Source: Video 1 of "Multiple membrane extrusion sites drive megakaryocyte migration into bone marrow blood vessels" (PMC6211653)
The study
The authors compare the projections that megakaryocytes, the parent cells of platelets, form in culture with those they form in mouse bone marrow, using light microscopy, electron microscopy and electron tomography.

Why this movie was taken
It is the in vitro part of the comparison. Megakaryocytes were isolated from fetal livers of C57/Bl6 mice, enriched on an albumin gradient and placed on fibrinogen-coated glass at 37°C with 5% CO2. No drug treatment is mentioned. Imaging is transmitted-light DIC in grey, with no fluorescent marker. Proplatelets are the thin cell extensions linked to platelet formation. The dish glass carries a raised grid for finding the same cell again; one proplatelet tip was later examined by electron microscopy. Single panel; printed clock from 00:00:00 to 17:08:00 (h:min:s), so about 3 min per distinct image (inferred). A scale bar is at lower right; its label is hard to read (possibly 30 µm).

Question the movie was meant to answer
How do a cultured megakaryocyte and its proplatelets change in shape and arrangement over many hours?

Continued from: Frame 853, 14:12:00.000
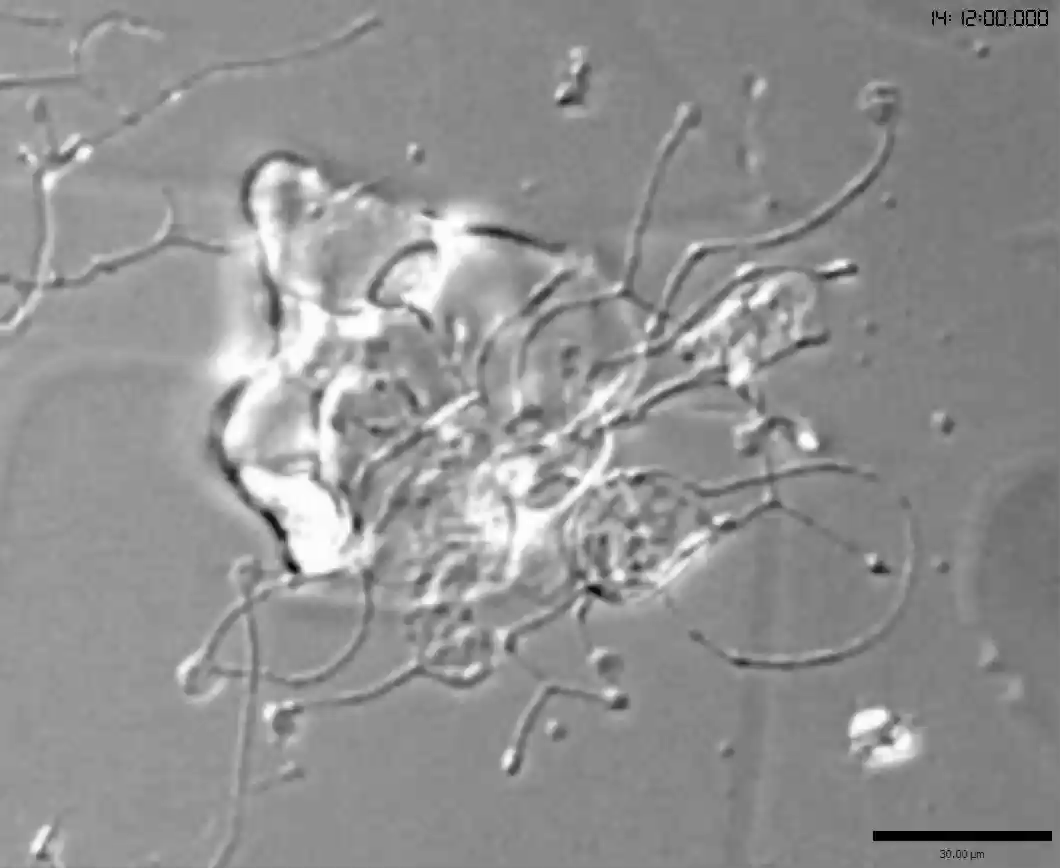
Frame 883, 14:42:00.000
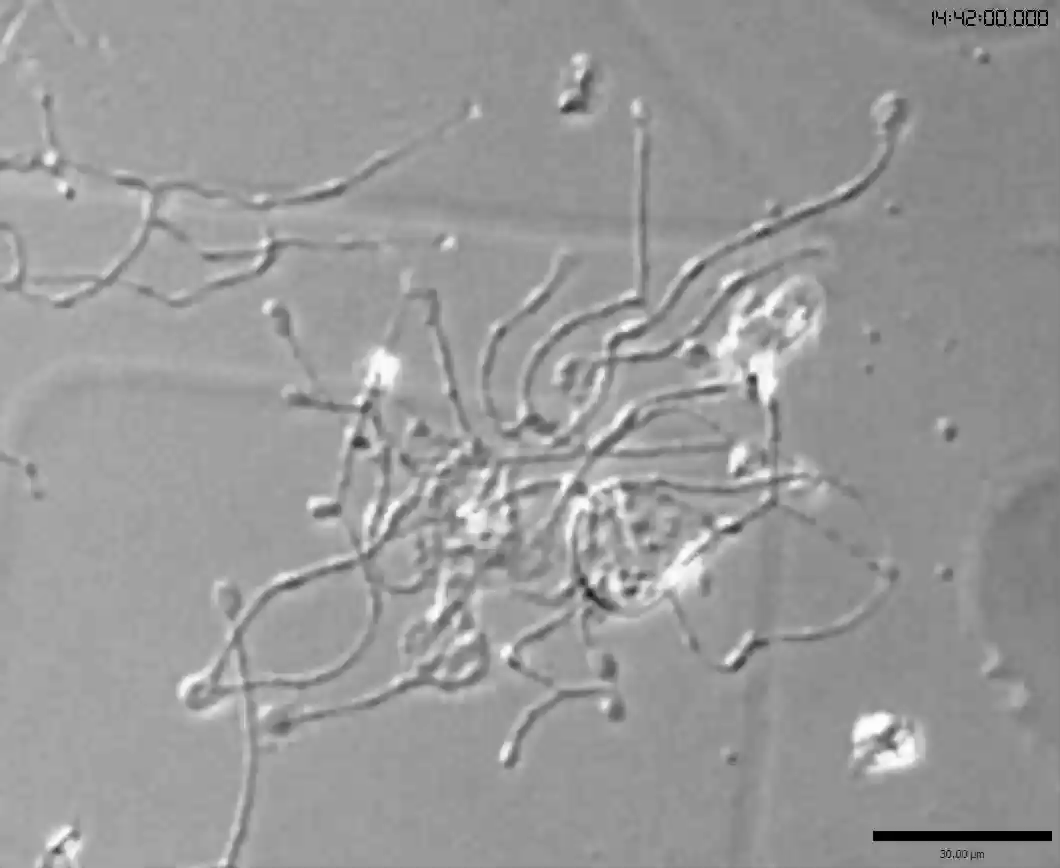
The megakaryocytes keep bending and repacking proplatelets without much gain in reach. The large cluster is gone by 14:16, leaving the outer arms in place, so it left no obvious damage and was probably only passing overhead.

Between 14:36 and 14:42 the lower cell's long-lived loop loses its rounded far arc. Its lower part becomes angular and meets the bead of a thread that previously lay inside the loop. The loop also turned angular near 06:44 and 07:32 and was round again within minutes. The elastic microtubule bundle is therefore probably buckling again, though slipping or a break cannot be excluded and defocus may hide a link.

Among the outer arms, one hooked end straightens into a bulb by 14:22, then hooks again by 14:42, consistent with reversible microtubule coiling. Beside it, a mobile shaft swings, and a refractile knot about 5 µm wide appears, perhaps folded shaft. The upper cell's side arm swings upright, still about 32 µm long.

The neighbour's proplatelets keep shifting much as they did before the cluster came.

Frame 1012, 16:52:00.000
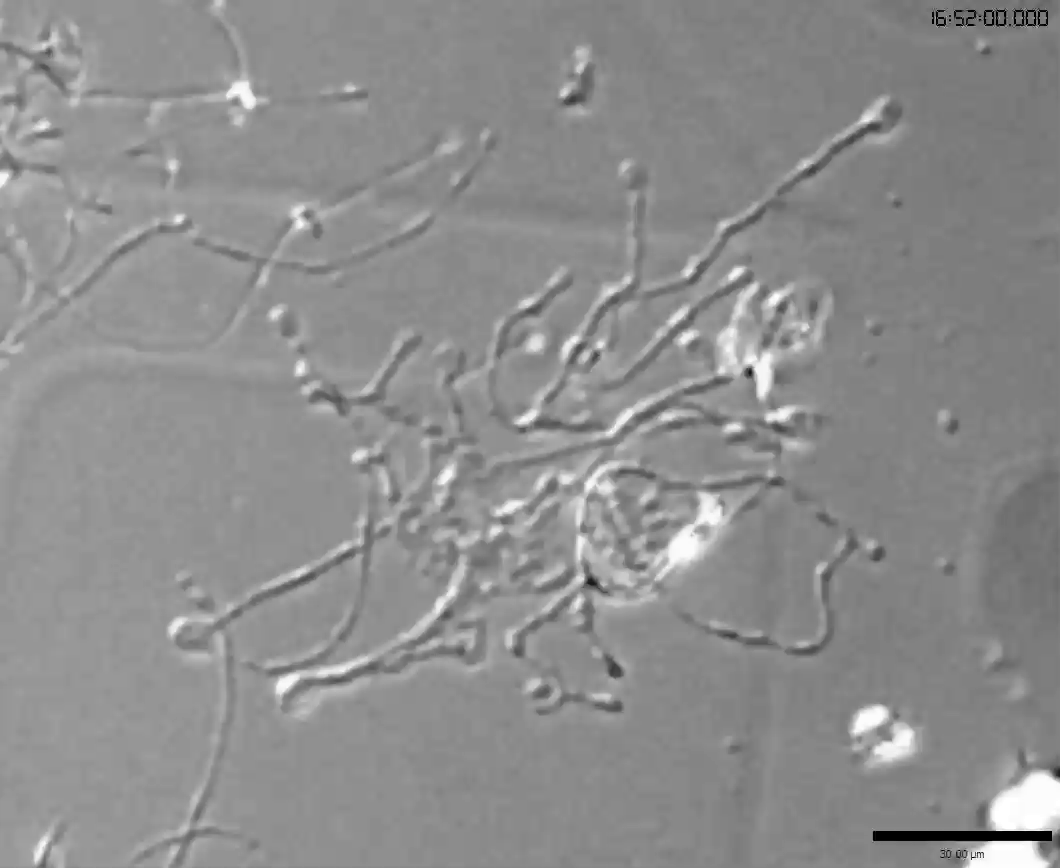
The megakaryocytes are consolidating existing proplatelets, with little lasting new reach. In the lower cell, the bright knot in the core fades by 15:24, and crumpled folds below it become a thick shaft ending in a broad bulb. Its tip barely advances, so cytoplasm and membrane probably go into thickness. Refractile material along the granular body's rim disperses by 15:24 but condenses again by 16:08, so packing is reversible. At the corner, a thread about 39 µm long reaches out around 15:36 but is no longer extended by 15:46.

The upper cell's side arm shortens from about 32 to 23 µm between 14:44 and 14:48 as its end curls over. It partly re-extends by 15:24, then ends near 20 µm with a round bulb. Coiling of the microtubule bundle at the tip fits this better than slow retraction. Its longest shaft straightens and turns knobbly while its bulb holds position.

The large loop is round again by 14:52, folds to a sharp corner at 15:10, recovers by 15:16 and kinks once more from 16:44, so it buckles reversibly. A neighbour's beaded proplatelet reaches the upright arms around 15:36, by contact or overlap. The outer dumbbell curls and loses its visible link by 16:46, before another drifting cluster passes at 16:48–16:50, so the cluster did not detach it; a hidden thread could remain.

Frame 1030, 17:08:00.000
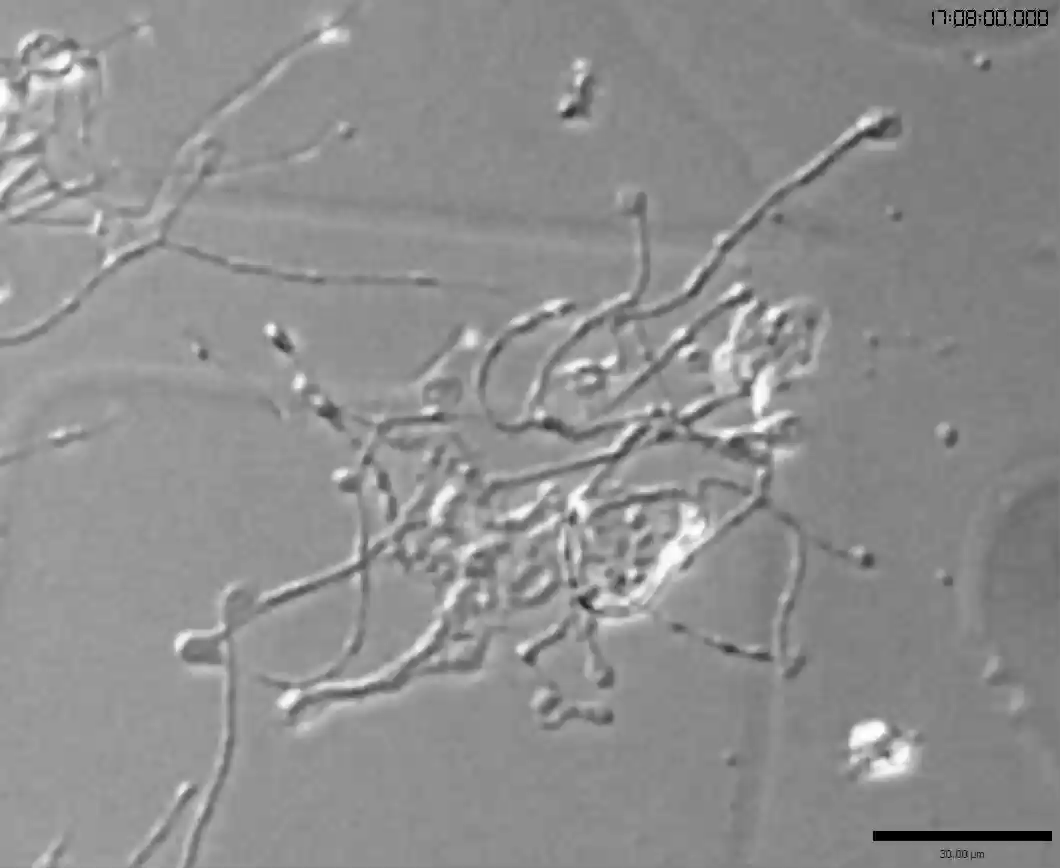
The megakaryocytes end the movie still bending proplatelets they already have, with no certain gain in reach. In the lower cell, the large loop kinks, rounds out by 17:00, then draws in by about 9 µm to a sharp corner by 17:04. It took nearly the same shape at 15:10 and recovered within minutes, so a slack shaft buckling is likelier than a break, although the corner now carries a small bulb and the movie ends before any recovery. The neighbouring bead stays put as the arc moves away, so their earlier meeting was contact or overlap.

The granular body's smooth rim separates into narrow strands, and a shaft now rises from it toward the upper cell, further evidence for wound proplatelet. Nearby upright arms fold down between 17:00 and 17:04. The upper cell's longest shaft and side arm hardly change.

The outer dumbbell stays in place while the neighbour's proplatelets keep shifting, so a hidden tether or adhesion remains likely. After 17 hours, granular cores and bulb-tipped shafts persist, and no release can be proven.

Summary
The megakaryocytes turn compact cytoplasm and membrane into proplatelets, then keep bending, folding and redistributing them for 17 hours. From other work, the demarcation membrane system supplies membrane, microtubule bundles support and elongate the shafts, and actin-dependent bending helps create new ends. None of these components is labelled here. At 00:00 two masses already carry branched shafts. By 03:24 the lower mass has opened around a granular body, probably a nucleus with leftover cytoplasm, and by 04:20 it has built a loop about 38 µm across. The upper cell contracts between 03:24 and 04:20, stays compact for hours, then re-extends from about 06:32. It unpacks by 08:06, and its longest shaft grows from about 48 µm at 08:48 to about 60 µm by 09:10, measured from a branch point beside the remnant. From about 12:20 the cells mostly straighten, swing, fold, shorten and thicken existing shafts, with little lasting new reach. At 17:08 granular cores remain among long, bulb-tipped shafts. No platelet release is proven, and the exact number of megakaryocytes remains uncertain.

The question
The movie answers clearly how proplatelet shape and arrangement change, but only for one small group of cells. Crumpled, refractile masses (00:00) open into thin, branched, often beaded shafts with swollen tips (03:24, 07:04). These become longer, smoother shafts spread around granular remnants (12:56, 17:08). The change is not a steady outgrowth: shafts loop, hook, bead, smooth, fold and re-extend. The large loop persists for almost 13 hours, turning angular and rounding again several times (06:44, 07:32, 14:42, 15:10, 16:52), and ends the movie kinked. The movie only partly answers what drives this or whether fragments detach, because microtubules and fine threads are unresolved. It shows nothing of marrow proplatelets, so it supplies only the culture side of the comparison.

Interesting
1. The upper megakaryocyte compacts and later re-extends (03:24–08:06). This could mean that actomyosin contraction can reversibly repack proplatelets. I am fairly sure of the reversal but unsure of the mechanism. Live tubulin, F-actin and myosin reporters with a death marker, with and without blebbistatin, would test it.

2. Shafts lengthen at two speeds: slow advances near 0.4–0.6 µm/min and sudden appearances, such as a shaft nearly 20 µm long between 01:26 and 01:28. The fast mode is probably release of stored, folded shaft, perhaps including shaft wound around the granular body. Swaying can mimic it: between 08:28 and 08:48 a long shaft's tip swings widely with no lasting gain in length. I am moderately sure. Fast three-dimensional imaging with photoactivated tubulin marks, plus dynein inhibition, could separate unfolding from sliding.

3. Several apparently released pieces later prove to be connected (01:42–03:24). Fine membrane tethers could delay release and inflate counts of detached fragments. I am fairly sure for the pieces that visibly rejoin, less so for others, such as the late outer dumbbell. A membrane dye, cytoplasmic photobleaching and correlative electron microscopy would test continuity.

